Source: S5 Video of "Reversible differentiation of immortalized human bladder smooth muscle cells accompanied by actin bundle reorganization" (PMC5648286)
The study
The authors made a human bladder smooth muscle cell line, hBS11, by giving primary cells from an adult man mutant CDK4, cyclin D1 and telomerase (hTERT). They study its growth, its behaviour in differentiation medium, and its calcium signalling, electrical and contractile properties.

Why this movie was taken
It is one of the calcium tests on hBS11 cells, using membrane depolarisation instead of a receptor agonist. Cells were kept 14 days in differentiation medium (pmDM, low serum) and loaded with the calcium dye Fluo-4 AM (brighter when intracellular calcium rises). They were then placed in calcium-free Krebs-Ringer solution with 90 mM KCl, used to depolarise the plasma membrane; 2.8 mM calcium chloride was then added. Single-panel greyscale epifluorescence, one frame every 30 s, 30 frames, about 15 min; the sequence begins with the addition of calcium. No clock or scale bar is visible in the frames supplied.

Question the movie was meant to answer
Does the Fluo-4 signal change in cells held in high potassium once calcium is added to the medium, and if so when, in which cells, and for how long?

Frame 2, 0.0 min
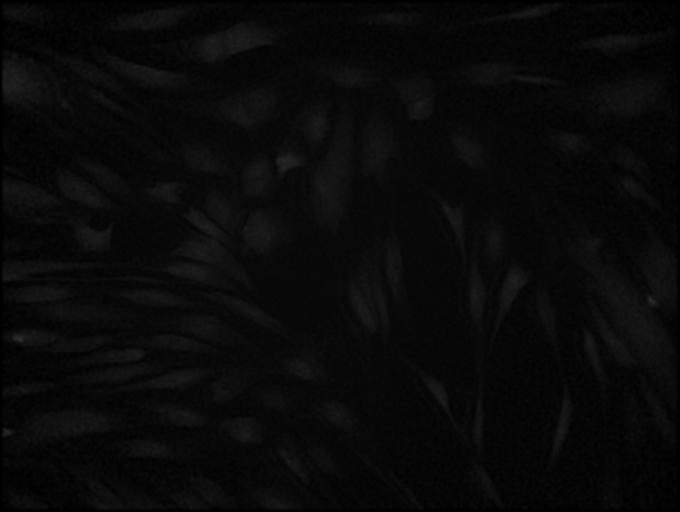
These human bladder smooth muscle cells, after 14 days in low-serum differentiation medium, lie mostly as long spindles packed side by side in curving bundles, with some broader cells and cell-poor gaps between them. In bladder muscle, depolarisation opens voltage-gated calcium channels, chiefly L-type (Cav1.2). Calcium enters, may release more from the sarcoplasmic reticulum through ryanodine receptors, and binds calmodulin, which activates myosin light-chain kinase and so contraction. Pumps and exchangers then clear it.

The experiment separates voltage from calcium supply. With 90 mM potassium outside, the membrane should sit near −10 mV, assuming typical cell potassium. Channels can open, but without external calcium little can enter; some may also inactivate during the wait. Adding 2.8 mM calcium restores the inward gradient. A rise would fit voltage-gated entry, but calcium-free solution can also drain stores, so store-operated entry could contribute.

At this moment the cells appear to be at low cytosolic calcium: Fluo-4 is uniformly dim, just enough to outline cell bodies, and no cell or group stands out as strongly active. The added calcium has produced no obvious response yet. Slight differences between cells probably reflect thickness and dye loading, so each cell is best judged against its own baseline.

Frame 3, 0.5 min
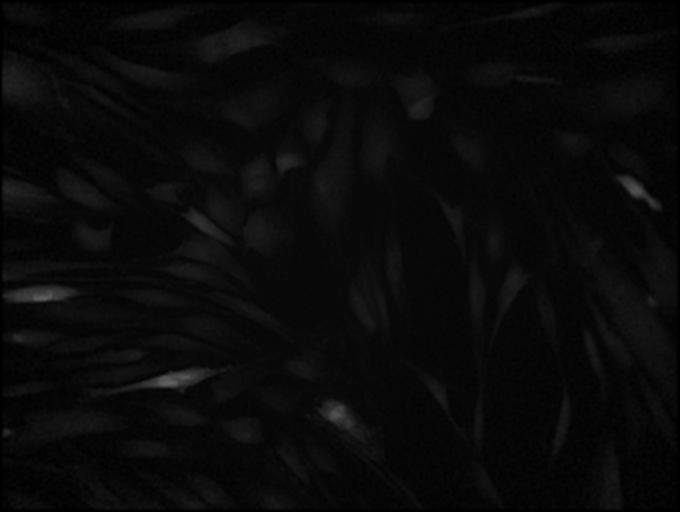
Calcium has now risen in a scattered minority of the muscle cells, within 30 s of its return to the medium. Four cells brighten strongly in Fluo-4, to four or five times their starting signal: two spindles in the densely packed bundle, one cell at that bundle's edge, and a small spindle across the culture. The spindle beside the cell-poor gap nearly doubles, and a few dimmer cells elsewhere also rise. In the clearest spindles the signal extends from the body into the tapering ends, so the rise is already cell-wide; the brighter middle may reflect the nucleus and greater thickness.

Most immediate neighbours stay near baseline although all share the same potassium and calcium. That argues against a wave spreading through gap junctions, and suggests the cells differ individually, probably in the number of calcium channels still available, in store filling or in clearance. Entry through depolarised L-type channels fits the speed, perhaps amplified by store release, but store-operated entry or spontaneous calcium transients would look the same here.

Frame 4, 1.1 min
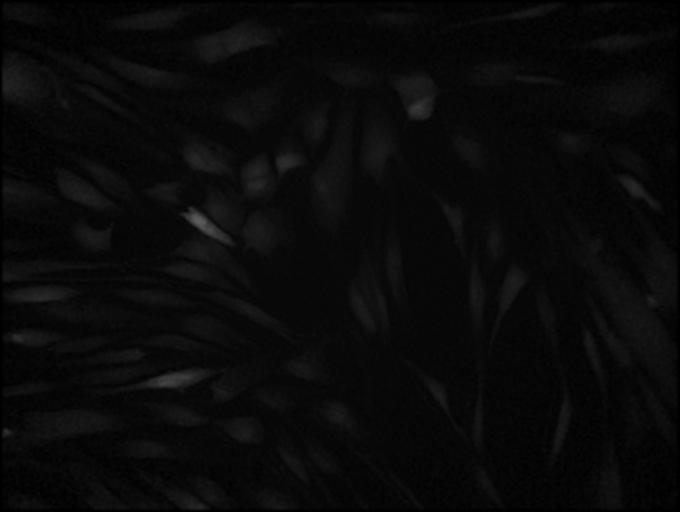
The first responders are already bringing their calcium down, although high potassium and calcium presumably still bathe them, while a second set of cells comes on. Of the four brightest cells, the one at the bundle's edge is almost back to baseline; the upper bundle spindle and the small spindle across the culture have lost about 70% of their rise but stay near twice their starting Fluo-4 signal. The lower bundle spindle keeps more than half of its rise. The spindle beside the gap is now the brightest, nearly four times its starting level. A broader cell near it has doubled, and so has a broad polygonal cell in the next group, which began rising at 0.5 min. Most others stay near baseline.

The strong responses are brief and unsynchronised. Entry probably falls as L-type channels inactivate through voltage and calcium-calmodulin, while SERCA, plasma-membrane pumps and sodium-calcium exchange clear the cytosol. A short burst of store release would decay similarly; store-operated entry alone fits less easily, unless the stores refilled quickly. At 30 s sampling, true peaks may be missed. No responding cell visibly shortens.

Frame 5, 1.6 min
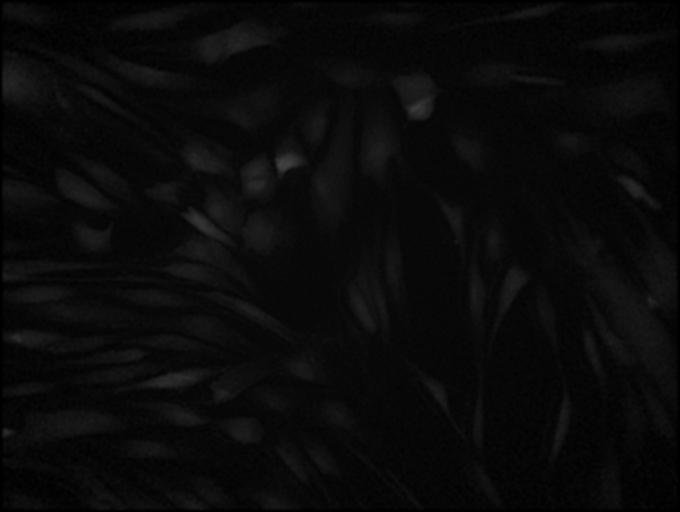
The two muscle cells that held the most calcium are now clearing it, but the first round of responses is not over. The spindle beside the cell-poor gap has lost about 60% of its rise in 30 s, and the lower bundle spindle has dimmed further. Nearby cells did not dim to match, so this is calcium removal rather than bleaching or dye loss across the culture.

Other cells behave differently. A small rounded cell in the cluster beside the gap brightens by more than half since 1.1 min, a late response still rising. The broad polygonal cell in the next group and the broad cell near the gap spindle stay about twice their starting signal for a second frame. Each cell therefore seems to set its own time course, probably through its own balance of channel inactivation, store release and pumping.

Cells that have not pulsed are also about a tenth brighter in Fluo-4 than at 0.0 min. A small sustained entry could do this: in mouse aorta, L-type "window" current sustains calcium during potassium depolarisation (PMC3499395). Slow dye maturation would look similar. The recovering spindles keep their length.

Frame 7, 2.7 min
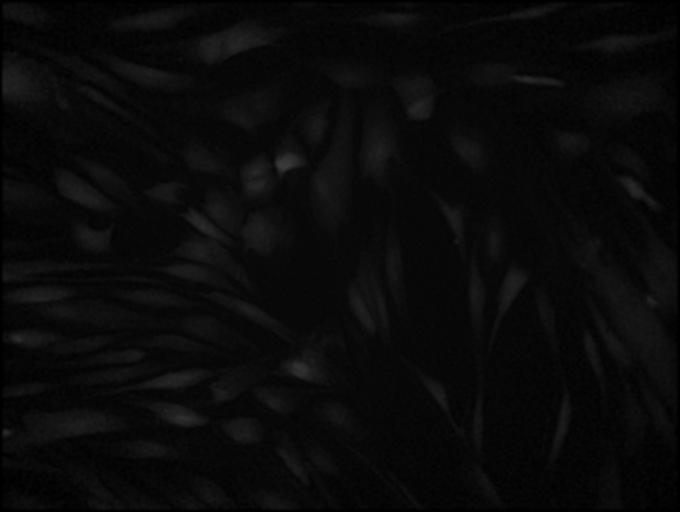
New muscle cells keep raising their calcium two to three minutes after it returned, as the first responders settle. By 2.1 min a spindle in the packed bundle has nearly doubled its Fluo-4 signal, which it still holds, while the small rounded cell in the cluster beside the gap peaks and then starts to fall. At 2.7 min a broad cell, where the packed bundle meets the central gap, abruptly doubles, strongest over its thick centre. A dimmer cell lying close by rises by about half in the same 30 s, and a thin spindle on the far side of the gap also brightens. The small far-side spindle, one of the first responders, rises modestly again.

Such late, abrupt rises are hard to explain by channel opening alone, since depolarisation came before the calcium. Probably calcium entry, by voltage-gated or store-operated channels, gradually refilled stores until they released a burst through ryanodine or IP3 receptors; spontaneous transients are equally possible. The two close cells could be linked, but one joint rise may be chance. Most neighbours stay quiet, so no wave is evident, and no cell visibly shortens.

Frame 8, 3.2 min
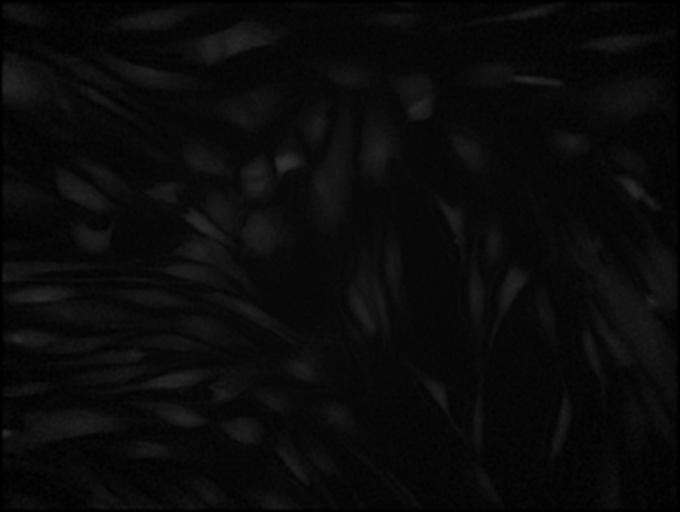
The late-responding muscle cell has already cleared almost all of its calcium. This broad cell, where the packed bundle meets the central gap, was near baseline at 2.1 min, doubled in Fluo-4 at 2.7 min and is now back close to its 2.1 min level. Its spread margin has faded almost to background, leaving a weak signal over the thick centre. The raised phase therefore lasted about a minute at most, although its true peak may fall between frames. The dimmer cell close by, which rose in the same frame, is falling with it, so the two may share a signal; chance remains possible.

This late response is as brief as the strongest early ones. That fits a self-ending pulse, probably store release or a short burst of channel opening followed by SERCA and membrane-pump clearance, better than steady store-operated entry. Store refilling as the trigger remains a guess.

Other cells are slower: the bundle spindle raised since 2.1 min is only now dimming, and the thin spindle across the gap stays up. Cells that have not pulsed now sit about 20% above their 0.0 min signal, so a small culture-wide rise is building beneath the pulses. No contraction is evident.

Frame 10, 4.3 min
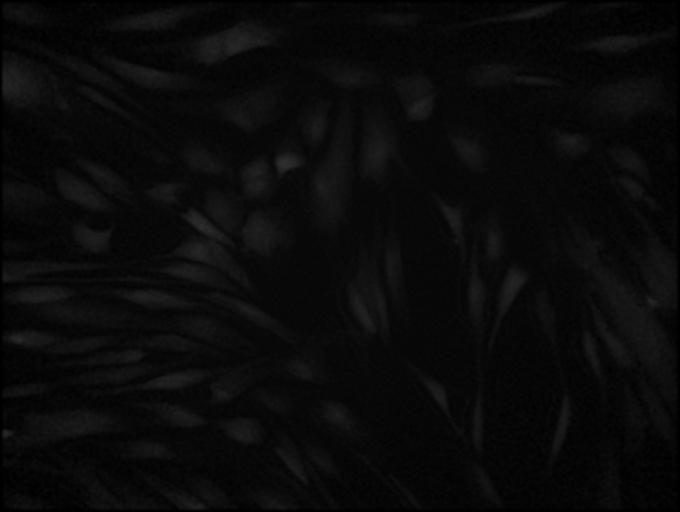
Calcium signalling is now down to scattered local events, with no strong pulse. On the far side of the culture, a small spindle that was raised at 3.2 min loses much of its Fluo-4 signal by 3.8 min. In the same 30 s the broader cell lying against it more than doubles, then falls back by 4.3 min. A thin spindle in a neighbouring group dims over the whole minute. By 4.3 min a spindle inside the packed bundle has risen by about half, and a spindle near the culture's edge that pulsed at 1.1 min is rising again.

The paired timing could mean a signal passed between the two touching cells, by calcium or IP3 through gap junctions or by released ATP. One pair is little evidence, though, and independent transients fit equally well; no other neighbour follows.

Cells that have not pulsed stay about 20% above their 0.0 min signal rather than returning to it. With potassium and calcium presumably still high, this fits a small residual entry balanced by SERCA and membrane pumps, though slow dye maturation could add to it. No cell visibly shortens.

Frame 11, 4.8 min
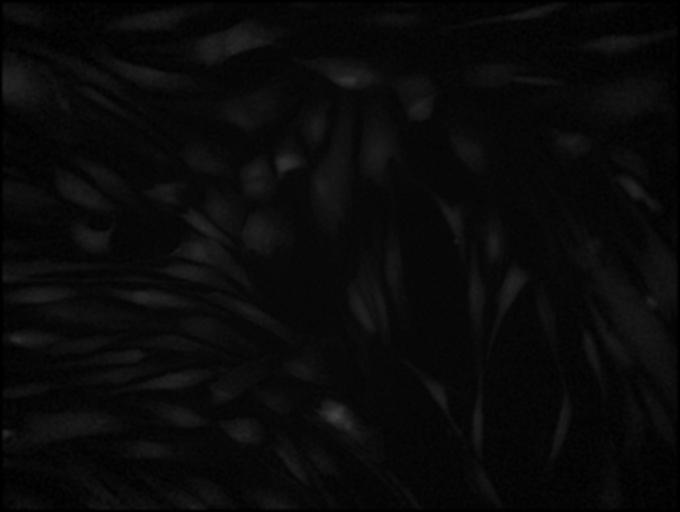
Calcium signalling has picked up again nearly five minutes after calcium returned, so the quieter spell before was not the end of the response. The broad cell at the packed bundle's lower edge, one of the first responders at 0.5 min, fires again: within 30 s its Fluo-4 signal rises nearly threefold, most over its thick centre and more faintly into its margin. A broad, tapering cell beyond the cell-poor gap more than doubles. The small spindle on the far side, another first responder, rises modestly once more, a thin spindle in the sparse group brightens slightly, and the bundle spindle already rising at 4.3 min edges higher.

These cells are far apart and most cells between them stay near baseline, so a travelling wave is unlikely; each probably crossed its own threshold. A cell that clears its calcium and fires again has kept a working entry or release pathway, so permanent channel inactivation cannot have ended its first pulse. Potassium and calcium presumably have not changed, so repeat firing fits stores that refill and release, or spontaneous oscillation, better than one synchronous opening of L-type channels. No cell visibly shortens.

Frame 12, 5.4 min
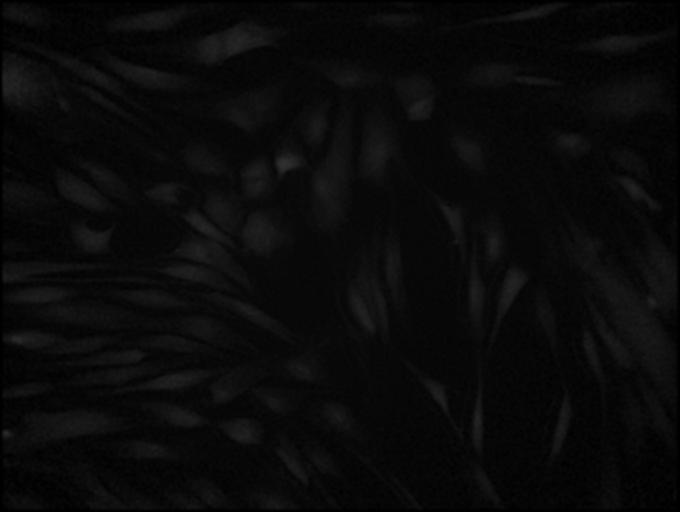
The second round of strong calcium signals is ending as fast as the first, while weaker responses continue. The broad cell at the packed bundle's lower edge, the brightest cell at 4.8 min, is back near baseline, so its raised phase again lasted about a minute at most. The tapering cell beyond the cell-poor gap and the bundle spindle also return to baseline; the small far-side spindle falls only slightly.

Two other cells are still rising. A thin spindle in the sparse group, which began to brighten at 4.8 min, reaches about one and a half times its earlier Fluo-4 signal, and a small dim cell near the fading one rises by about half; it also rose briefly at 2.7 min. Neither is obviously driven by its neighbours.

Early and late strong responders thus share a short pulse, although high potassium and calcium presumably persist. This again fits a self-limiting burst of store release or channel opening, with SERCA and membrane pumps then clearing the cytosol. Steady entry would more likely hold each strong response up. The trigger remains unresolved, and spontaneous transients still fit. No cell visibly shortens.

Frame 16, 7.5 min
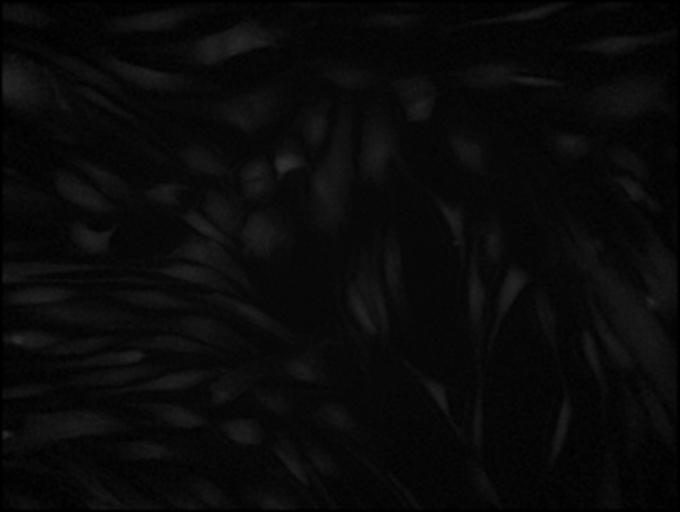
Two strong calcium pulses at 5.9 min give way to a quiet spell, with most muscle cells steady from 6.4 to 7.5 min. In the spindle group beyond the first gap, one cell, already slightly up at 5.4 min, reaches twice its usual Fluo-4 signal at 5.9 min and is back at baseline by 6.4 min. A spindle at the lower edge of the sparse group across the culture does the same, still slightly raised at 6.4 min. Adjacent cells do not change with them, so these are real local transients rather than a change in illumination. A cell at the culture's margin that rose at 2.1 min rises again, more weakly, at 6.4 min, and the small far-side spindle drifts slightly lower.

The two strong responders are far apart, so their shared timing is probably chance. Sporadic pulses suggest that clearance by SERCA and membrane pumps dominates in most cells, despite presumably continued high potassium and calcium; occasional store release or spontaneous activity fits. The quiet cells hold a signal about 25% above 0.0 min, so clearance has not brought them fully back. No cell visibly shortens.

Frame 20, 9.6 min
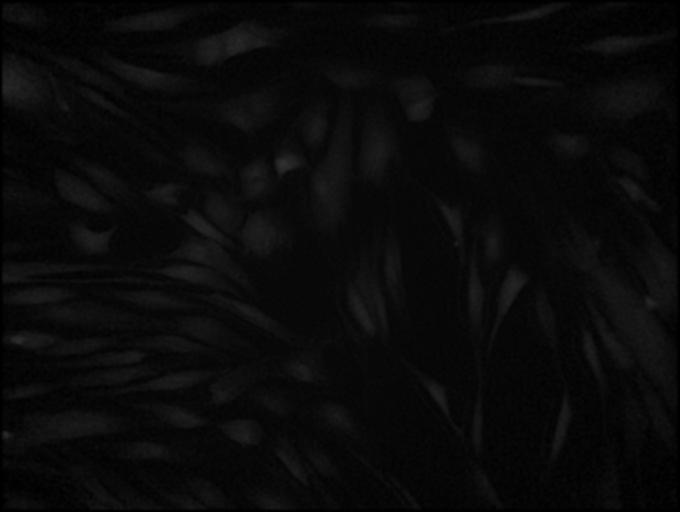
Two distant muscle cells pulse in these two minutes, showing that cells can still respond more than eight minutes after calcium returned. A spindle in the packed bundle, already slightly raised at 7.5 min, peaks in Fluo-4 at 8.0 min, then falls through 8.6 min to near its earlier level by 9.1 min. The signal is strongest in its thick, blunt end and fainter along its tail, which may reflect cell thickness rather than a local calcium source. On the far side, the broader cell that pulsed at 3.8 min does so again: it doubles by 8.6 min and has returned by 9.6 min. This time the small spindle lying against it shows no fall or rise just before, which weakens the idea that it triggers its partner. The small dim cell near the bundle's end also rises briefly at 8.6 min.

Recovery takes about a minute in both clear cases. Probably residual entry or store release continues while SERCA and membrane pumps gradually clear the cytosol; weaker clearance would look the same. The spindles packed against the first cell stay near baseline, again arguing against spread. No cell visibly shortens, and the rest of the culture stays quiet.

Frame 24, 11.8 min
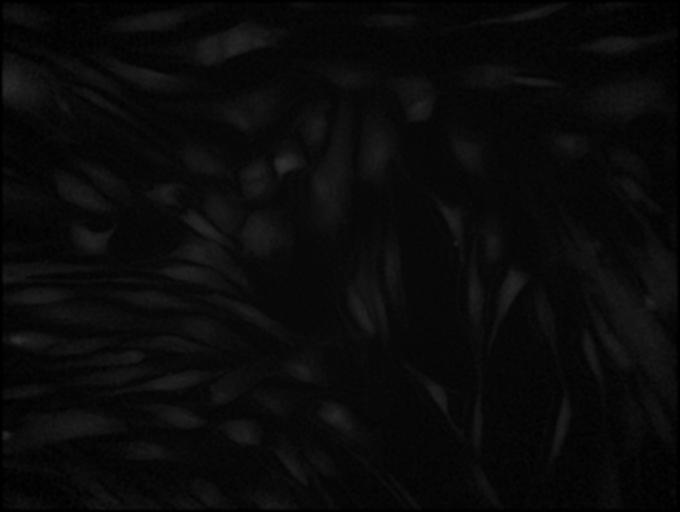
One broad muscle cell at the packed bundle's lower edge fires its third calcium pulse, about eleven minutes after calcium returned, while the rest of the culture stays nearly quiet. Its Fluo-4 signal is near baseline at 10.2 min, slightly up at 10.7, more than doubled at 11.2, and partly down by 11.8 min, still above baseline. The thick centre, probably over the nucleus, shows the rise best.

This is the cell that pulsed at 0.5 and 4.8 min. It has recovered fully each time and fired again after about 4.3 and then 6.4 min, with each sampled peak lower than the last, although 30 s sampling may miss the true maximum. Repeated firing fits a store that refills and releases, or channels that recover from inactivation while others stay closed. A single synchronous opening of L-type channels cannot explain it, whereas spontaneous oscillation remains possible.

Adjacent cells do not follow, so there is again no sign of spread, and the cell does not visibly shorten. SERCA and membrane pumps are presumably already clearing the calcium.

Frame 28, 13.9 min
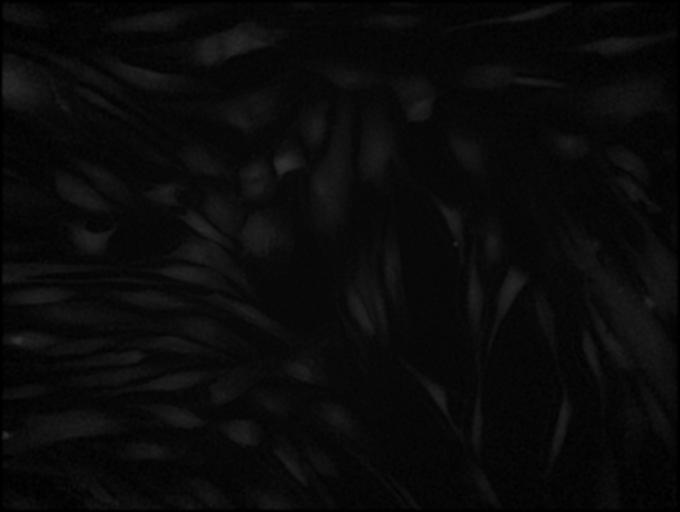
The broad muscle cell at the packed bundle's lower edge finishes its pulse, clearing its raised calcium between 11.8 and 12.3 min and staying near baseline through 13.9 min. Its Fluo-4 signal was highest at 11.2 min, so recovery took about a minute, much like most earlier pulses. The cells around it keep their own levels, so this is local clearance, probably by SERCA and membrane pumps once release or entry stopped, rather than bleaching across the culture.

Two earlier responders rise again, far from it. The thin spindle that was raised at 2.7 min climbs slowly to a weak peak at 12.9 min and fades. On the far side, the broader cell of the touching pair brightens by about half from 12.9 to 13.9 min, its third response after 3.8 and 8.6 min. Repeats in the same cells suggest they oscillate slowly on their own.

The quiet cells still sit over a quarter above their 0.0 min Fluo-4 signal. This may be a small sustained calcium rise, or slow dye maturation. Depolarisation with external calcium thus accompanies sparse, self-ending pulses on a slightly raised level, but without a control their cause stays open. No cell visibly shortens.

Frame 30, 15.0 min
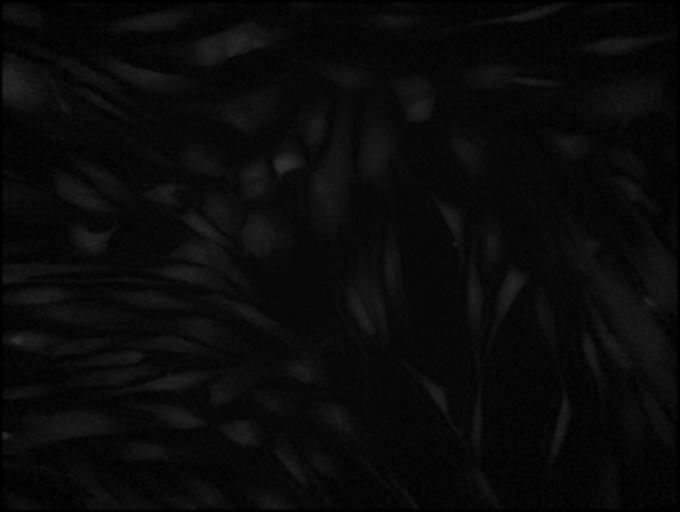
Strong calcium signalling is over, with one last small response in two touching muscle cells on the far side of the culture. The broader cell, raised in Fluo-4 at 13.9 min, dims by 14.5 min, while the small spindle against it brightens slightly and falls only by 15.0 min. Cells around them barely change, so this is local.

This is the same pair that changed in sequence near 3.8 min, but in the reverse order, and the broader cell fired at 8.6 min without its partner. Two slow, independent oscillators fit this at least as well as calcium, IP3 or ATP passing between them; limited local coupling remains possible.

Over 15 minutes, restoring calcium in high potassium was followed by scattered, mostly one-minute pulses in about a third of the cells, several of which fired more than once, without visible shortening. Almost all other cells rose by about a quarter in the first five minutes and stayed there. That sustained part may be residual calcium entry balanced by SERCA and membrane pumps, or slow dye maturation. L-type entry, store release, store-operated entry and spontaneous activity cannot be separated without channel blockers or a low-potassium control.

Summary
In bladder smooth muscle, depolarisation opens L-type calcium channels; calcium entry, often amplified by store release, can activate contraction, and SERCA, membrane pumps and sodium-calcium exchange clear it. Here 90 mM potassium should already hold the hBS11 cells depolarised, so returning calcium restores the gradient for entry. Fluo-4 is low at 0.0 min. By 0.5 min four scattered cells rise four- to fivefold and a few others less; more follow at 1.1 to 2.7 min, so about half of all pulses start early. Later pulses continue at 3.8, 4.8, 5.9, 8.0, 8.6 and 11.2 min, several in cells that had already fired. Beneath them, cells that never pulse brighten slowly by about a quarter over roughly five minutes and stay there to 15.0 min. No travelling wave or visible shortening appears; shortening of less than about 5% would be missed.

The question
Yes: Fluo-4 changes after calcium addition, in two ways. Clear pulses occur in about a third of the cells, spindles and broad cells alike, first at 0.5 min and last clearly at 11.2 min, with weak ones to 14.5 min. Most are raised for about 0.6 to 1.4 min, the shortest limited by 30 s sampling. Nearly all other cells show a small gradual rise of about 25% that lasts to the end. The pulses are certain. The slow rise is measurable and is not matched by the cell-free background or most debris, but it rests on a single starting frame, and slow dye maturation could contribute. Without a low-potassium control, calcium-free recording or channel blockers, the movie cannot show that depolarisation caused either.

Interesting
1. The same cells fire again. The broad cell at the packed bundle's lower edge pulses at 0.5, 4.8 and 11.2 min, each sampled peak lower, and a broader far-side cell at 3.8, 8.6 and 13.9 min. Such cells probably refill and release stores, or oscillate spontaneously; in cultured human airway muscle, spontaneous oscillations needed external calcium but were unaffected by L-type blockers (PMC4190647). Confidence in the repeats is high, in the cause low. Compare normal and high potassium, adding nifedipine, a SERCA inhibitor or a store-operated channel blocker.

2. Most cells show only the small sustained rise. It may be residual "window" entry through L-type channels, which sustains calcium in potassium-depolarised mouse aorta (PMC3499395), held down by pumps. Confidence that it is calcium is moderate. Record a longer calcium-free baseline, use a ratiometric dye, and add nifedipine during the rise.

3. Strong responders usually leave touching neighbours quiet. One touching pair changes in sequence near 3.8 and again near 14 min, but in opposite order, and one of its cells fires alone at 8.6 min; two cells near the central gap rise together at 2.7 min. Coupling may be limited to a few contacts; confidence is low. Uncage calcium or IP3 in one cell, with and without gap-junction blockers or ATP-degrading apyrase.

